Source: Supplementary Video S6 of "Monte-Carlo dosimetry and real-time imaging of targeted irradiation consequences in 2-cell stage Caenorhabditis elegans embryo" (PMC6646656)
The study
The authors use a charged-particle microbeam to hit one chosen nucleus in living 2-cell C. elegans embryos with a counted number of protons, film the embryos afterwards, and model the energy deposited.

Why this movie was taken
It is the irradiated case for strain GZ264 (Video S5 is the non-irradiated control). GFP::PCN-1, the worm PCNA, is a replication factor; it is nuclear while the nuclear membrane is complete and is released into the cytoplasm when the membrane breaks down. The nucleus of AB, the larger anterior cell (it appears to be the left one here), is targeted at time 0 with 3 MeV protons (10,000 in the matching figure; beam spot 1.5 µm). P1, the smaller posterior cell, is not targeted. AB gives ABa and ABp; P1 gives EMS and P2. Single panel, widefield epifluorescence, greyscale, one frame every 10 s, printed clock 00:00 to 53:10 min. Scale bar 10 µm in the matching figure, presumably the same here.

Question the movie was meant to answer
After one nucleus is irradiated, how do the nuclei look and when do the cells divide, in the targeted lineage and in the untargeted one?

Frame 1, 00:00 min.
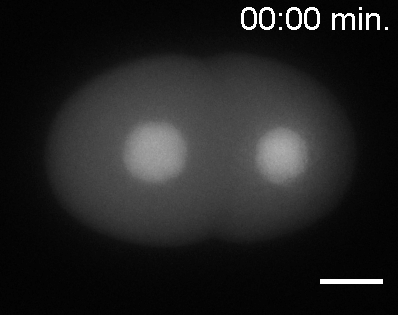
This two-cell C. elegans embryo consists of AB, the larger anterior blastomere, and P1, the smaller posterior germline precursor, pressed together inside the eggshell. Both run rapid cycles that, in other work, are essentially alternating S phase and mitosis with little or no gap, driven by maternal supplies. AB normally divides about two minutes before P1, partly because polarity gives AB more mitosis-promoting activity and P1 a stronger replication checkpoint.

PCN-1 is the sliding clamp that tethers DNA polymerase to its template, and it also serves in repair. Nuclear import concentrates GFP::PCN-1 while the envelope is complete, so its escape will time entry into mitosis and its return will time nuclear reassembly. The protons should break DNA along their tracks through AB's nucleus; P1 serves as the untargeted neighbour in the same shell.

Now both cells are before envelope breakdown: each holds a round, sharply bounded, PCN-1-rich nucleus above a dimmer cytoplasmic pool. AB's nucleus is about 10 µm across and P1's about 8 µm, large enough to suggest that both have been importing protein for some time, probably in S phase or approaching prophase. PCN-1 looks nearly even within AB's nucleus, with no local focus or gap marking a hit, so damage is not yet visible with this reporter.

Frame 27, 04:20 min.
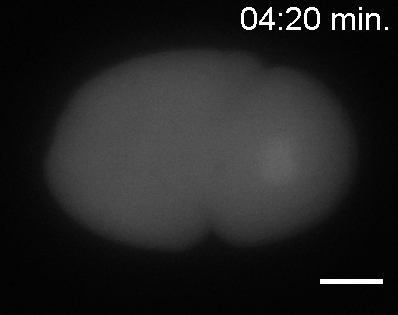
AB enters mitosis almost at once after irradiation, and P1 follows about three minutes later. AB's nuclear PCN-1 has largely drained by 00:40 and is nearly level with the cytoplasm by 01:30; the spilled pool makes AB's cytoplasm brighter than P1's, while P1's nucleus stays sealed. P1 begins losing PCN-1 between 02:50 and 03:40, keeping only a faint nuclear patch by 04:20. AB was therefore in late prophase at time 0, not S phase, and the order AB then P1 is preserved. The hit probably came too late for a DNA-damage checkpoint to hold AB back, so breaks may be carried into mitosis.

By 04:20 AB has lengthened and skewed, one end riding over P1 and tilting their border. This fits anaphase spindle elongation in a confining eggshell, which in normal embryos pushes ABp to the future dorsal side. AB shows no clear furrow or reformed nuclei yet, and this reporter cannot show whether its chromosomes separate cleanly.

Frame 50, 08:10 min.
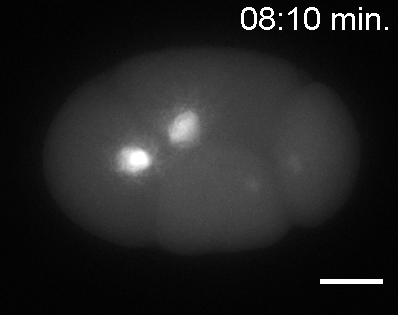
Both cells complete division, so the hit has not blocked AB's mitosis or cytokinesis. AB furrows by 05:00-05:40 and its daughter nuclei begin reimporting PCN-1 by 05:20-05:40; P1's daughters do so from about 07:50-08:10. That lag is only about half a minute shorter than the lag at entry, so AB's mitosis was prolonged by half a minute at most. The embryo is now a four-cell diamond: ABa anterior, ABp dorsal, EMS ventral and P2 posterior.

As envelopes reseal, import drains PCN-1 from ABa's and ABp's cytoplasm and stocks their nuclei, probably for the S phase that soon follows. EMS, just out of mitosis, still has the brighter cytoplasm.

AB's daughter nuclei lie about 9 µm apart beside their new border, the same spacing as in the unirradiated embryo at this time, so closeness alone does not mean they are held together. Their shape differs: the unirradiated pair is already two smooth ovals, while these are lumpy, with corners turned toward each other. No clear bridge shows, only a barely detectable streak between them at 08:10. Whether the pair rounds up will distinguish damage from slow reassembly.

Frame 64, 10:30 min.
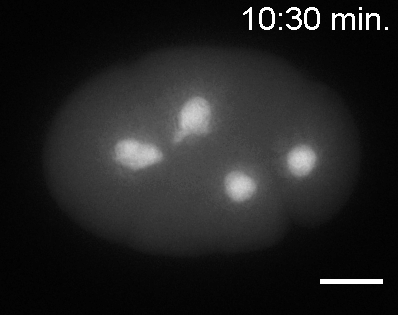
AB's daughters now show what looks like the damage: their nuclei are sealed and importing but have not rounded up. ABp's nucleus grows a tail from 08:30 and ABa's tapers into a lobed wedge. The two points face each other across the new border, and by 10:30 the nuclear bodies have moved slightly apart while the tips stay about 3 µm from each other.

P1's daughters provide a comparison within the same shell. EMS and P2 nuclei go from faint, irregular patches to round, PCN-1-filled spheres in just over two minutes, moving from about 7 to 10 µm apart as their cytoplasm drains. AB's pair is older by about two and a half minutes, so early reassembly no longer explains its shape, and in the unirradiated embryo the AB daughters form smooth ovals with no facing points.

Broken or fused chromosomes probably lagged or stretched between AB's spindle poles, and the envelope closed around the trailing chromatin. A faint PCN-1 streak crosses the gap in a few frames between 08:20 and 09:00, but it flickers against the glow of the two nuclei, so a continuous strand remains a guess. DNA is unlabelled here; in the companion embryo with labelled histone, an irradiated AB does leave chromatin bridging its two daughters.

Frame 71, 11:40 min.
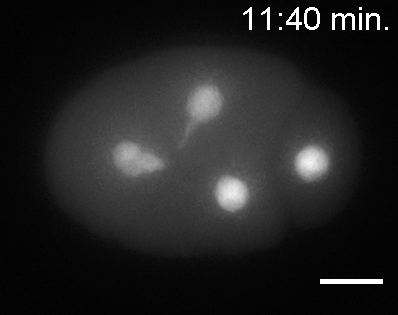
ABp's nucleus is being pulled off a tethered end. Its main body moves about 2 µm from the ABa border and rounds up, while the tail tip stays behind and the tail thins to a thread 4-5 µm long, so only the trailing part is held. ABa stays a lobed wedge, and the facing tips remain 3-4 µm apart. Centrosome-linked microtubules probably move the body while chromatin caught at the division site resists. This strengthens the bridge idea, though no strand is visible across the gap now.

PCN-1 is also fading in both AB nuclei, as it has since about 09:30, while the EMS and P2 nuclei brighten, enlarge slightly and separate from about 10 to nearly 14 µm. This is probably the normal course of a young nucleus, filled fast and then diluted as it grows: in the unirradiated embryo the AB pair also peaks and fades while EMS and P2 are still filling. It therefore needs neither leaky envelopes nor a new mitotic entry, and both AB nuclei keep clear edges. Simple bleaching would not spare the P1 daughters; drifting out of focus could contribute.

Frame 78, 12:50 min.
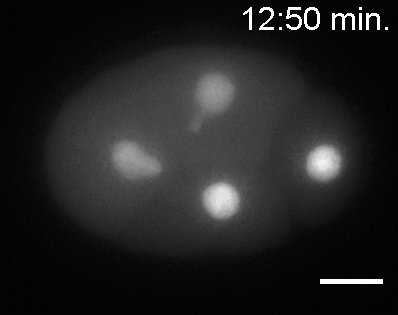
ABp's trailing nuclear strand appears to come free. Until about 12:20 its tip stays almost put while the body moves away. The tip then gives way, and between 12:40 and 12:50 the tapered thread recoils into a short stalk ending in a small knob. ABa's pointed tip blunts at the same step, and the gap between them widens from about 4 to 8 µm. Near-simultaneous release on both sides suggests a shared tether, probably a chromatin bridge that broke or was cut at the division site. In the companion embryo with labelled histone, the chromatin bridge between AB's daughters parts at a similar age. No continuous bridge is visible here, so independent detachment remains possible.

Both AB nuclei keep dimming slightly but stay well above their cytoplasm with clear edges, and ABp's swells, so growth and dilution still explain the change better than mitotic envelope breakdown.

EMS and P2 nuclei stay round and bright, enlarge slightly and separate to about 17 µm, continuing an apparently normal interphase.

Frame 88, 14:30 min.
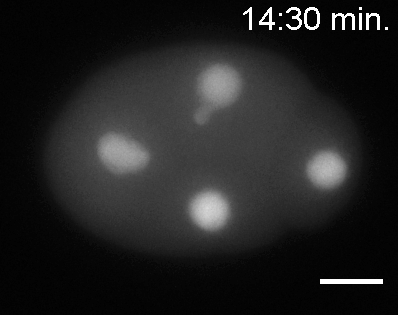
The AB nuclei, released from their tether, now move freely, but neither has returned to a normal shape. ABp's stalk and knob follow the nuclear body instead of staying at the border, and the stalk shortens from about 3 to 2 µm as the nucleus swells slightly. This fits slack nuclear envelope, probably still enclosing trailing chromatin that is no longer anchored. ABa's wedge relaxes into a blunt, two-lobed oval, and the gap between the two widens to about 10 µm, again with no visible bridge.

The AB nuclei have stopped dimming, while the EMS and P2 nuclei enlarge and fade, P2's in particular. The P1 daughters thus pass through the same fading a few minutes after the AB daughters, probably as growth dilutes PCN-1. All four nuclei brighten together in a single step at 14:10, which is an imaging or focus change rather than a burst of import. All four keep PCN-1 and clear edges, so none has entered mitosis.

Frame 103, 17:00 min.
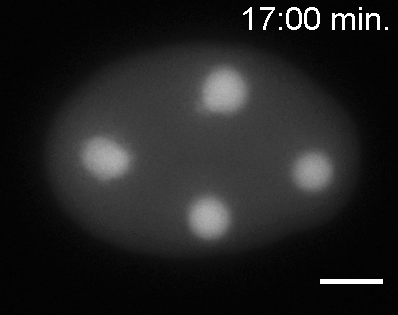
The AB daughter nuclei regain part of their round shape now that nothing holds them at the division site. ABp's stalk draws in against the nuclear body by about 15:40 and leaves only a faint bump at 17:00, while ABa loses its narrow lobe and becomes a short oval. Continued envelope growth and import probably smooth the slack membrane and fold the trailing chromatin back in, although a remnant turned out of focus would look similar. Smoother nuclei do not mean repaired chromosomes.

PCN-1 recovers slightly in both AB nuclei while EMS and P2 keep fading, so all four converge in brightness and the AB envelopes evidently hold PCN-1 well. ABa's nucleus moves about 2.5 µm toward the anterior, and P2's moves inward as the notch beside ABp flattens, probably reflecting cell packing.

All four nuclei remain sealed. The AB pair has been importing for over 11 minutes. In the unirradiated embryo, ABa and ABp begin to lose PCN-1 together at about this age, roughly 12 minutes after reimport, so an undisturbed pair would be about to enter mitosis.

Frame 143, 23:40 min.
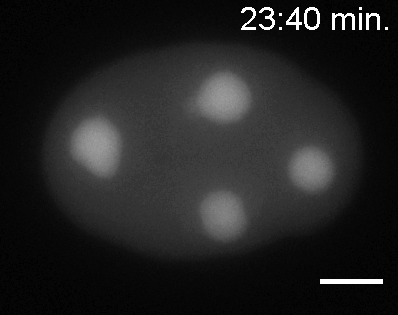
The AB daughters stay sealed in interphase, and their nuclei keep growing without entering mitosis. ABp's reaches about 8.5 µm and ABa's about 8 by 10 µm, both still rich in PCN-1 18 minutes after import resumed. In the unirradiated embryo both AB daughters lose their nuclear PCN-1 only 12-13 minutes after reimport, so the targeted pair is clearly late. EMS, sealed for nearly 16 minutes here and 14-15 there, shows that the embryo as a whole runs only a little slow. Damaged or incompletely replicated DNA probably holds back mitotic entry in the AB pair.

Their shapes remain abnormal: ABp keeps a faint knob beside its nucleus throughout, and ABa lengthens again into a teardrop with a blunt tapered end. The knob is probably a thin envelope extension or micronucleus-like remnant holding little PCN-1.

The EMS and P2 nuclei grow more modestly, to about 7-8 µm, and remain compact. EMS's becomes slightly oval, shifts about 2 µm toward P2 and fades more than the AB pair, perhaps nearing prophase. If it breaks down first, the normal AB-before-EMS order will have reversed.

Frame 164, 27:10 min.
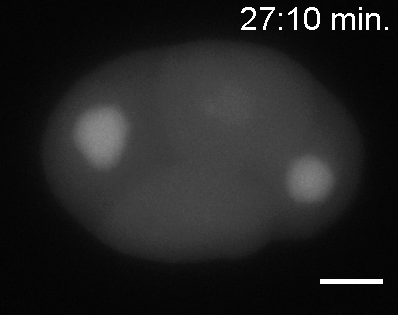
EMS enters mitosis before either AB daughter, reversing the usual order. EMS's nuclear PCN-1 starts to fall between 24:20 and 24:50 and is almost gone by 26:00, as its cytoplasm brightens. ABp follows about a minute later, draining between 25:20 and 26:40 to a faint patch at 27:10. ABp spent about 20 minutes from reimport to breakdown and EMS 16-17, against about 12 and 14-15 in the unirradiated embryo, where ABa and ABp drain together some four minutes before EMS. General slowing cannot explain so large a shift, so the delay belongs mainly to the targeted lineage.

ABa stays sealed and PCN-1-rich, still tapered, although it is normally nearly synchronous with ABp. Each cell therefore seems to time mitosis from its own nucleus, and ABa probably inherited more damage or unfinished replication. A checkpoint hold is possible but not shown; the delay that AB mounts to ultraviolet damage is weak, only about 12% of its cycle (PMC5058509). ABp's release suggests its hold was temporary or bypassed, not that its DNA is repaired.

ABp's tapered side dims along with the nucleus, favouring a connected extension over a separate micronucleus. P2 also remains sealed, but it normally divides after EMS.

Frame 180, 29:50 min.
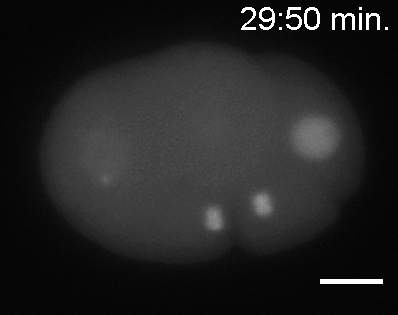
ABa finally enters mitosis, and it does so last of the three cells: its nuclear PCN-1 falls from about 28:30 and leaves only a faint patch by 29:50. Its envelope stayed sealed for nearly 23 minutes, against about 20 in ABp and 16-17 in EMS. ABa's hold was thus also temporary or bypassed. As ABa drains, a spot about 1 µm wide stands out at its tapered end and persists, fading. That end once faced the division site, so the spot is probably trapped damaged chromatin still carrying PCN-1, or a small pocket sealed separately.

EMS divides on schedule. It is furrowing by 28:30, and its presumed daughters, MS anterior and E posterior, reimport PCN-1 from 29:00 into small, compact, unconnected nuclei, unlike AB's lobed pair. P2 stays sealed, as expected, but its nucleus moves about 7 µm dorsally, probably displaced by E.

ABp shows no daughter nuclei or clear furrow. Its spindle normally lies left-right, so segregation may be hidden along the viewing axis.

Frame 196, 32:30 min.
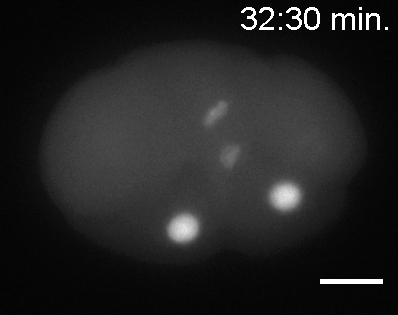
ABp rebuilds two separate daughter nuclei despite the inherited damage: two PCN-1-filled bodies emerge faintly at 31:40 and brighten by 32:30. They lie about 7 µm apart, so the division is not hidden along the viewing axis after all. One is a narrow bar and the other irregular. No bridge shows, but such shapes suit newly forming envelopes, so it is too early to call either abnormal. ABp took about six minutes from first drainage to reimport, against about four and a half in EMS here and in the AB daughters of the unirradiated embryo. Damaged chromosomes may have slowed its mitosis, though this is a guess.

ABa has no reformed nuclei yet. Its bright spot leaves the old tapered end between about 30:00 and 30:50 and moves some 3-4 µm toward the cell's middle, fading as it goes, until it is lost by about 31:40. Material riding on chromatin as the spindle gathers it would move this way, which weakens the idea of a lasting sealed pocket; loss of focus could explain the fading.

MS and E become round about a minute and a half after they begin importing, grow to about 5 µm and separate from 8 to 17 µm. P2 drains between about 30:40 and 32:00, entering mitosis after EMS as expected.

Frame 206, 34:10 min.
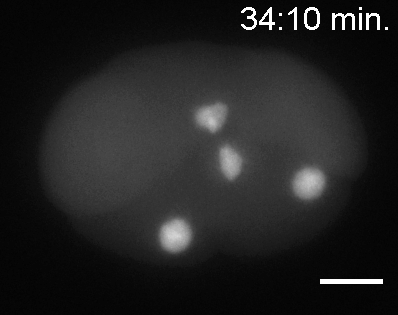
ABp's daughters import PCN-1 but fail to round up, so the damage now seems to have passed through a second division. Two and a half minutes after import began, the dorsal nucleus has swollen from a bar into an angular, lobed wedge with uneven PCN-1, and its sister into a spindle about 3.5 by 5.5 µm. MS and E were round about a minute and a half after import began, so simple early reassembly, which I had left open, is now less likely. The nuclei sit about 8 µm apart, which is not unusual by itself: ABa's daughters in the unirradiated embryo lie about as close at this age but are round. The facing points, within 3 µm of each other, are what recall AB's tethered pair. Envelopes probably formed around lagging or joined chromosomes again, but no bridge shows.

MS and E separate from 17 to about 23 µm, stay round, and dim slightly, perhaps diluted by growth.

ABa still has no nuclei, nearly six minutes after drainage began, and its cytoplasm holds the released PCN-1. That matches ABp's slow mitosis, so a block cannot be inferred yet. P2 also remains in mitosis.

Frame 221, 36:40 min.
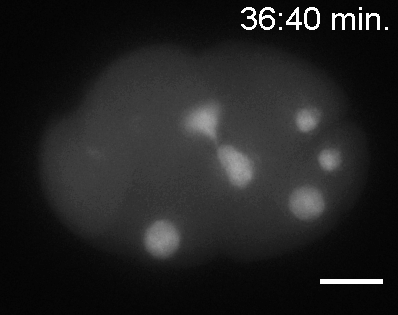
ABp's daughter nuclei now show a nearly continuous link, far clearer than anything seen between AB's own daughters. From 34:40 their facing tips extend, and by 36:40 a thin, PCN-1-containing neck almost or fully closes the gap, even as the nuclear bodies swell and move from about 8 to 9 µm apart. Envelope has probably formed around stretched chromatin and filled by import, strengthening the case that damage compromised a second segregation. The DNA is unlabelled, and widefield blur could hide a small gap.

P2 supplies a normal comparison: it furrows by 35:20, and its daughters, presumably C dorsally and P3 posteriorly, turn from faint bars into compact, separate, nearly round nuclei. Its mitosis took about four and a half minutes, like EMS's.

ABa finally appears to divide: an indentation forms at its dorsal side, and a faint PCN-1 bar appears at 36:40, perhaps with a fainter partner. That is about eight minutes after drainage began, arguing against a permanent block but for a slow mitosis. MS and E keep growing and dimming in interphase.

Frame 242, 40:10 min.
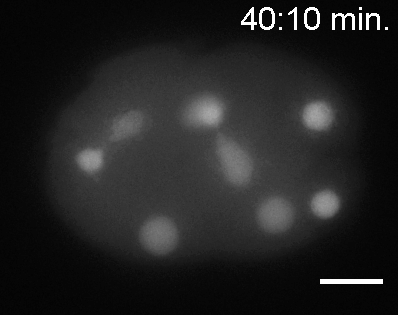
ABa completes its delayed nuclear division, confirming the faint second partner, but its daughters reform unequally. The anterior nucleus condenses from a bar into a bright body about 4 µm across. Its dorsal sister starts as ragged clumps, then becomes a dim, blurred oval with a tail pointing back toward it. ABa's cytoplasm drains, so import works. Raggedness and blur are weak evidence of damage: in the unirradiated embryo, AB daughters also reform one bright and one ragged, blurred nucleus, because their spindles tilt out of focus. There, ABa's pair becomes two compact spheres within about two minutes, whereas here the sister is still elongated and tailed more than three minutes on. Fragmented or missegregated chromatin therefore remains possible. The pair lies about 8 µm apart, a normal spacing.

The ABp neck persists for several minutes, then fades, leaving a tiny or unresolved gap by 40:10. The upper nucleus rounds up while the lower stays a teardrop pointing at it, with centers still only about 9 µm apart. The bridge may be thinning or breaking, but there is no recoil like the earlier release.

C and P3 again provide the untargeted comparison: their nuclei become 5 µm spheres and separate from about 7 to 14 µm. E's nucleus shifts anteriorly, probably as P3 moves ventrally beside it.

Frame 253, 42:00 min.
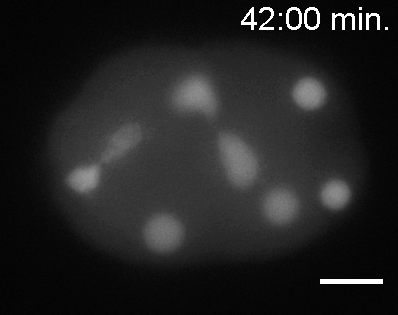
ABa's daughter nuclei now reveal a link of their own. From about 40:30 the bright anterior nucleus and its dim sister extend facing points, and by 42:00 a thin PCN-1-containing neck almost or fully joins them while their centers stay about 8-9 µm apart. Both targeted-lineage cells have thus produced a bridge-like division, probably as envelope forms around chromatin stretched by the inherited damage. The sister stays dim; in one open compartment free PCN-1 should mix, so the neck is probably too narrow or closed, unless defocus hides the true level.

ABp's daughters pull apart from about 9 to nearly 13 µm, opening a gap of 2-3 µm. The upper nucleus, which I said was rounding up, draws a blurred tail toward its still tapered partner. This suggests a persistent or only recently lost tether, without clear recoil.

C and P3 nuclei stay round and separate to nearly 17 µm; all eight nuclei remain in interphase.

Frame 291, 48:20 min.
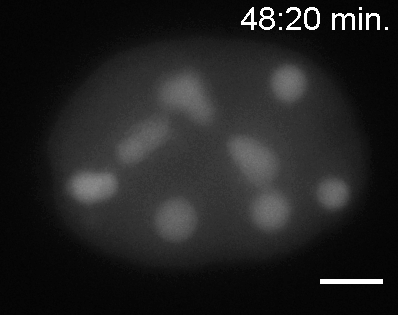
ABa's daughter nuclei lose their visible link as both fill and swell. The thin PCN-1-containing neck persists past 45:00, then disappears by about 47:20, while the centers part from about 9 to 11 µm without obvious recoil. It was probably stretched until it broke or became too thin to resolve. The dim sister broadens without losing brightness as most other nuclei fade, so its PCN-1 content still rises and my poorly sealed envelope idea is weakened: it now looks more like slow import, although focus could contribute. The anterior nucleus reaches about 8 µm long and becomes two-lobed.

ABp's daughters separate to about 14 µm, yet the narrow end of the lower nucleus still points straight at its partner at 48:20. No strand is visible between them, so this may be a shape left by an earlier tether, or a link too thin to see. The taper eases only slightly as the nucleus broadens. Both stay misshapen, so growing apart has not restored roundness.

MS, E, C and P3 nuclei remain round. All eight are still sealed, including MS and E after about 19 minutes, but these cycles normally lengthen, so this shows no delay in the untargeted lineage.

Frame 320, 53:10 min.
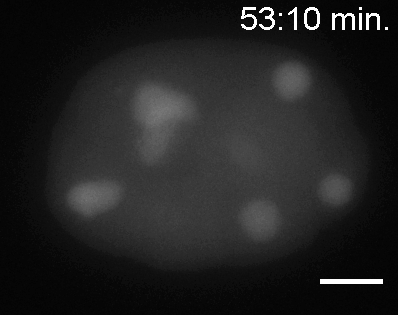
MS, in the untargeted lineage, enters mitosis about 22 minutes after reimport began, and one ABp daughter appears to do so at nearly the same time. MS's nucleus dims from about 51:00 and is nearly level with its cytoplasm by 52:20. The lower ABp nucleus fades and shrinks more gradually, from about 49:00 to a trace at 53:10. Four minutes is slow for envelope breakdown, which took one and a half to two minutes in ABp and ABa, so a slow leak or drift out of focus may have come first. If it is mitosis, a misshapen nucleus can still enter it, without showing that its DNA is repaired.

The upper ABp nucleus, lobed and sealed, lags its sister, although AB-derived sisters normally divide nearly together and before MS. This fits damage shared unequally, with each nucleus timing its own entry. Both ABa daughters also remain sealed, but only about 16 minutes after reimport, so their late birth may explain that. One now overlaps the upper ABp nucleus, probably at another depth rather than fused. A shared dip in brightness at 52:30 affects every nucleus and is not a cell-cycle change.

E, C and P3 stay round and sealed; E normally follows MS. The movie ends with the targeted lineage asynchronous and abnormally shaped, while the untargeted one keeps round nuclei and its expected order.

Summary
In these embryos, import concentrates PCN-1 in sealed nuclei and envelope breakdown releases it, so each nucleus reports its own cell cycle. AB was already about to divide when targeted: its nucleus drained by 01:30, P1's by about 04:20. Both divided, and their daughters resumed import by 05:40 and 08:10. EMS and P2 nuclei became round and separated. ABa and ABp nuclei formed facing points, and ABp's tail stayed anchored until it recoiled at about 12:45. EMS then entered mitosis first (24:20-26:00), followed by ABp (25:20-26:40) and finally ABa (28:30-29:50). P2 followed at 30:40-32:00. Daughters of ABp (from 31:40) and ABa (from about 36:40) again reformed misshapen, with thin links at 36:40 and 42:00; MS, E, C and P3 stayed round. By 53:10, MS and probably one ABp daughter had entered mitosis. Probably AB carried broken DNA through mitosis, leaving joined or trailing chromatin that distorted envelopes and slowed later cycles.

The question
The movie answers the shape question clearly and, set beside control S5, most of the timing question. Targeted-lineage nuclei were tailed, lobed or linked through two divisions (11:40, 36:40, 53:10), while untargeted-lineage nuclei reformed round; in S5 the AB daughters were smooth ovals. AB's first division was hardly delayed (00:00-08:10). Its daughters' next entry was: ABp took about 20 minutes from reimport and ABa nearly 23, against about 12 for both in S5, so EMS went first (27:10) instead of about four minutes after them. The untargeted lineage kept its order but was also somewhat slower than in S5: EMS 16-17 against 14-15 minutes, P2 about 22-23 against 18. Temperature, embryo-to-embryo variation or an indirect effect could explain that smaller shift. One embryo per condition, with DNA unlabelled, cannot establish how common this is, prove chromosome damage, or separate a checkpoint from unfinished replication. The companion histone movies support damage: bridging chromatin after AB was hit, none in their control.

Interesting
1. ABp entered mitosis about three minutes before ABa, although these sisters normally divide nearly together, as they do in S5. Damage may be shared unequally, with each nucleus timing its own entry. The asynchrony is clear, the cause a guess; the delay AB mounts to ultraviolet damage is weak (PMC5058509), so unfinished replication is a serious alternative to a checkpoint. Test: deplete ATL-1 or CHK-1 and ask whether the gap closes, allowing for their normal effect on timing.

2. Bridge-like links recur a generation after the hit, and the first apparent tether releases suddenly. Broken ends may fuse and be pulled apart again. I am confident of the second-generation links, moderately so of chromatin inside; between AB's own daughters only a faint, flickering streak was seen. Test: film labelled histone and an envelope marker in 3D, with and without LEM-3, a midbody nuclease that processes bridges in these embryos (PMC5820297).

3. ABp and ABa took about six and eight minutes from drainage to reimport, against about four and a half in EMS and P2 and in the AB daughters of S5. The spindle checkpoint may prolong mitosis, or reassembly may be slow. I am moderately sure, since dim early nuclei are hard to time. Test: label histone and tubulin, and deplete MDF-1 or MDF-2.

